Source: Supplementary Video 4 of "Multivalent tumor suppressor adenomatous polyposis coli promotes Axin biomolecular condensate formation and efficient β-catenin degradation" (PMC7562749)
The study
The authors purify fragments of the disordered region of APC, which carries several binding sites for β-catenin and Axin, and examine their physical behaviour in the test tube. They also express the fragments in SW480 colorectal cancer cells.

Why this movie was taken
Lowering the salt in a solution of the APC fragment 20R2-7 (residues 1351–2070, made in E. coli) gives micrometre-sized spherical granules. This is a time lapse of such granules, without bleaching; there are no cells. Protein is 25 µM in 150 mM NaCl, with 5% SNAP-tagged 20R2-7 labelled with SNAP-Surface 549 added, so the bright signal (grey) reports the APC fragment. Single panel, spinning disk confocal, 63× objective, filmed 30–60 min after mixing. The methods give 5 s between time-lapse images and 100 frames in total; this file has 11 frames and no printed clock, so its exact timing is unsure. Scale bar 2 µm.

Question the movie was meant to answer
What physical state are the granules in, judged by how their shape, number and position behave over time?

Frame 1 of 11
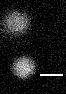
The APC fragment 20R2-7 has separated from solution into dense granules, and two of them are in view as separate, roughly round bodies about 2 µm across, with a gap of nearly their own width between them. In cells, this disordered stretch of APC carries binding sites for β-catenin and Axin, and it helps the destruction complex gather β-catenin for phosphorylation and degradation. Here no partner has been added, so the fragment is presumably held together by many weak contacts between its own chains, probably partly electrostatic since lowering the salt brings the granules out.

The labelled APC is concentrated in both bodies and sparse between them, as expected for a protein-rich phase beside a dilute one. The fine speckle is at the level of camera noise, so it does not show internal structure. The upper granule is dimmer and more diffuse, probably because it lies partly out of the focal plane rather than holding less protein.

Roundness suggests surface tension shaped a liquid, but a droplet that has since gelled could also stay round. The test is contact: liquid droplets should fuse and relax into one larger sphere, whereas solid-like granules should stick and keep their outlines. At this point they are not touching.

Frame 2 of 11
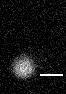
The upper APC granule has left the imaged plane, most likely as a whole body carried off by Brownian motion or slight flow. Only background remains where it was, while its neighbour stays in place, round and about 2 µm across. A free sphere of this size in water should wander about 1.5 µm along each axis in 5 s, enough to leave a thin confocal section. A faint glow has also appeared on one side of the granule that stayed, where the solution was dark before; it probably comes from a granule hovering out of focus close by, perhaps the one that left.

Fusion is a poor explanation: merging two similar granules should give a sphere roughly a quarter wider and, if still in focus, the survivor shows no growth. Dissolution is also unlikely, since both granules share the same buffer and only one is gone, though this frame cannot exclude it. The remaining granule is probably resting on or stuck to the glass. Without a clear contact, liquid versus gel stays open.

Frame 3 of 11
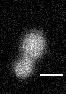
Two APC granules are now in contact or nearly so, and may be starting to coalesce. A granule slightly over 2 µm across has come into the imaged plane and sits against the one that stayed, with labelled APC running continuously between them through a waist about 1.5 µm wide instead of the earlier gap. It is probably the granule that left the plane, which makes dissolution less likely, though its identity cannot be proved across the gap in view.

If the bridge is real, the two protein-rich phases have joined, and surface tension should pull APC into the neck to reduce the exposed surface. The granule that stayed has kept its place and its size, so there is no sign yet that it has emptied into its partner; any flow so far is confined to the neck.

The waist is only slightly brighter than the overlapping blur of two spheres that barely touch, so it favours joining without proving it. Sticky gels can also adhere, and spheres at different heights could mimic a neck. Rounding into one body would separate these.

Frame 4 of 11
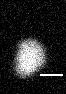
The two APC granules are merging into one body, as liquid droplets do when surface tension pulls their shared surface toward a sphere. The waist has filled in, leaving a single egg-shaped granule, and its long axis has shortened from roughly 4.4 to 3.5 µm while it is now about 2.7 µm across. For this to happen, the weak contacts between APC chains must break and re-form quickly enough for protein to flow within one frame interval, about 5 s if the stated timing applies. A firmly gelled pair should have kept its two-lobed outline.

The narrower end still points toward the granule that stayed in place, so rounding is incomplete, perhaps slowed by adhesion to the glass. The merged body is also brighter, probably because more of it lies in focus rather than because the protein has become denser. One granule sliding over the other could also shorten and brighten the pair, so a lasting, rounder single body would strengthen the case for fusion.

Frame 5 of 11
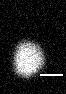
The merged APC granule is still relaxing toward a sphere, now more slowly. The narrow end that marked the granule that stayed in place has broadened and blended into the rest, and the body has shortened from about 3.5 to 3.3 µm while widening slightly, from about 2.75 to 2.85 µm. The large change came one interval earlier and a smaller correction follows. This is expected when surface tension drives the flow, because the pull weakens as curvature evens out.

The body remains single with no returning waist, which weakens the idea of one granule sliding over another, though tilting could still mimic part of this small change. Two 2 µm spheres should make one about 2.5 µm wide, so the merged body is larger than simple pooling predicts. The parents may have been cut away from their widest planes, or the body may be flattening on the glass.

If frames are 5 s apart, relaxation over seconds suggests a phase far more viscous than water, probably because APC chains keep re-forming contacts as they flow. Four other condensates measured with optical tweezers were also hundreds to thousands of times more viscous than water [PMC8514506].

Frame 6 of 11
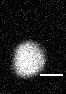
The merged APC granule has nearly finished rounding, and its shape changed only slightly over this interval. It has become a little wider, about 2.95 µm against 2.85, while its length stays near 3.3 µm. Widening without shortening is not what pure rounding of a fixed volume should give, so some of the gain may come from the granule spreading on the glass or settling so that the section cuts it nearer its widest plane. The granule remains single, with no waist and no sign of its two parents separating, as expected if their APC has pooled into one liquid body.

The remaining elongation could reflect weak surface tension acting on a viscous phase, or adhesion to the glass holding part of the edge. The body is still clearly larger than the 2.5 µm expected from two 2 µm spheres. Off-centre sections of the parents or spreading could explain this; uptake of a third granule is possible, but none was seen.

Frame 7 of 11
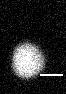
The merged APC granule has almost reached its rounded resting shape. It is now about 3.0 µm wide and 3.2 µm long, against 2.9 and 3.3 µm before. The latest step alone is within the blur of the edge, but it continues the same direction as the earlier steps: a two-lobed pair, then an egg, then a near-circle. Such a large early change followed by ever smaller ones is what surface tension produces in a viscous liquid. A gel would probably have stalled with its lobes or narrow end preserved.

The granule's centre has shifted by at most about 0.2 µm, whereas a free sphere of this size in water would wander roughly 1 µm along each axis in 5 s. It is therefore probably held near the glass, by weak adhesion or simply by resting there. Spreading on that surface could also contribute to its width, so its outline in this plane cannot prove that it is spherical.

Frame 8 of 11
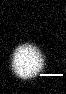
The merged APC granule is close to its resting shape, with only a marginal change over this interval. It is about 3.0 µm wide and 3.2 µm long, nearly circular, and the slight shortening is no larger than the blur of its edge. It remains one body with no seam or returning lobes, and it stays in place, consistent with being held near the glass.

Taken together, the length-to-width ratio has fallen from about 1.3 just after merging to about 1.1, with most of the fall in the first two intervals. If frames are 5 s apart, that is of the order of 10 s, or a few seconds per micrometre of granule size, pointing to a dense, slow-flowing phase whose APC chains still rearrange. Adhesion to the glass could slow this, and because the interval is unconfirmed and the final shape not yet known, the figure is only an order of magnitude.

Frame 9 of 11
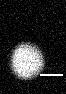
The merged APC granule did not visibly change over this interval: it stays a single body, about 3.0 µm wide and 3.2–3.3 µm long, in nearly the same place. With the outline almost round, surface tension has little left to correct, so a liquid droplet should now hold its shape. There is no sign of dissolving or of another granule joining. Over the last several intervals, however, its outline has grown by a few per cent in area, by widening without getting shorter, and its edge has sharpened a little. That would fit slow spreading on the glass or settling into focus better than uptake of protein, although this single plane cannot separate them.

This stillness by itself does not show fluidity, because a gelled sphere would look the same; the case for a liquid rests on the earlier fusion. The slight remaining elongation is small compared with the blur of the edge, or could reflect pinning to the glass.

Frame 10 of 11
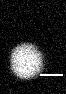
The merged APC granule kept its shape over this interval, remaining a single, nearly round body about 3.0 µm wide and 3.2–3.3 µm long, so coalescence appears to be over. No lobe or seam has returned, which further supports true pooling of APC rather than two granules overlapping for a moment.

The whole granule moved sideways by less than 0.1 µm. A free sphere of this size in water would typically wander about 1 µm along each axis in 5 s, so the granule is probably still held at or near the glass, although slight stage drift could produce such a small shift.

The length-to-width ratio is still near 1.1 and has not clearly fallen in the last few frames. The slight elongation may therefore be lasting, perhaps because the glass pins part of the edge, but it is still close to measurement error.

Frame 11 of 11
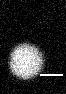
The merged APC granule has settled: it remains one nearly round body, now about 3.1 µm wide and 3.3 µm long, and has hardly moved. The ratio of about 1.05 is the lowest so far, so the last note's suggestion of a lasting elongation gains no support. The outline became rounder by widening, not shortening, which again could be slight spreading on the glass or a change in focus.

Across the movie, two separate granules met, joined and rounded into one body that stayed whole for several frames. That sequence favours a slow-flowing liquid, in which weak contacts between APC chains probably break and re-form fast enough for surface tension to reshape the droplet within seconds, if frames are 5 s apart. A firm gel would be expected to keep two lobes; in simulations, droplets whose contacts harden before fusion finishes stay non-spherical [PMC8924231].

This is a single event, and the final width still exceeds the 2.5 µm expected from two 2 µm spheres, so off-centre imaging, spreading on the glass or an unseen third granule remain possible. Shape alone also cannot show how freely APC molecules mix inside; photobleaching recovery would test that.

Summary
The APC fragment 20R2-7 separates from solution into protein-rich granules without cells or added partners, presumably because many weak contacts link its disordered chains. Times assume 5 s per frame, which this file does not confirm. At 0 s, two separate granules about 2 µm across were in view. By 5 s one had left the imaged plane while its neighbour stayed, probably held near the glass, with a faint out-of-focus glow beside it. At 10 s a granule, probably the same one, lay against that neighbour, with a waist about 1.5 µm wide between them. By 15 s the pair had become a single egg-shaped body about 3.5 µm long and 2.8 µm wide. Most of the remaining rounding came by about 25 s: the length-to-width ratio fell from 1.3 to 1.1, then reached about 1.05 at 50 s. After 20 s the body rounded by widening without shortening, to about 3.1 by 3.3 µm, while its centre moved by about 0.25 µm. APC therefore probably rearranged within seconds, and the dense phase showed no sign of dissolving.

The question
The granules behave like slow-flowing liquid droplets: two bodies became one, their number fell, and the product rounded and stayed whole. The movie answers the question partly, with good support for liquid. Frame 1 shows separate granules, frame 3 contact, frame 4 the egg-shaped intermediate, frames 5–8 rounding, and frames 9–11 a stable product. A firm gel should have kept two lobes. The limits are a single event, a granule that left the plane before contact, one optical section and uncertain timing. Position shows only that whole granules can move or rest on a surface. Molecular mixing was not measured here, but other movies of the study help. In Supplementary Video 3 a second pair fuses, its ratio falling from about 1.85 to 1.1. In Supplementary Videos 1 and 2 the bleached half of a granule about 3 µm wide regains label over tens of frames and the two halves even out, so APC does move within granules.

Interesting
First, the merged granule is larger than expected. Two 2 µm spheres should make one about 2.5 µm wide, but it reached about 3.1–3.2 µm, roughly twice the expected volume if spherical. Its outline also grew slightly after merging, whereas the fused pair in Video 3 shrank in outline as it rounded. It may have spread on the glass or settled into focus, the parents may have been cut off-centre, or an unseen granule may have joined. The excess is fairly sure, its cause is not; z-stacks on coated and uncoated glass would separate these.

Second, the granules still fused at 30–60 min after mixing, so APC had not visibly hardened. At 5 s per frame, rounding took a few seconds per micrometre, slower than the four condensates in one study, which took about 10 ms to 0.6 s per micrometre [PMC8514506]. That study also found that elastic stress relaxation can set fusion speed, so slow rounding need not mean viscosity alone. The pair in Video 3 took several times more frames to round, so either the frame intervals differ or fusion speed varies; confidence in the rate is low. Timed imaging of many fusions at different ages and salt levels, with Axin or β-catenin added, would test ageing and partner effects.

Third, one granule moved freely while the other stayed, and the merged body drifted about 0.4 µm back toward the place of the granule that stayed. This suggests that APC wets or sticks to glass, which could slow rounding. Confidence is low; contact angles and tracking on passivated glass would test it.

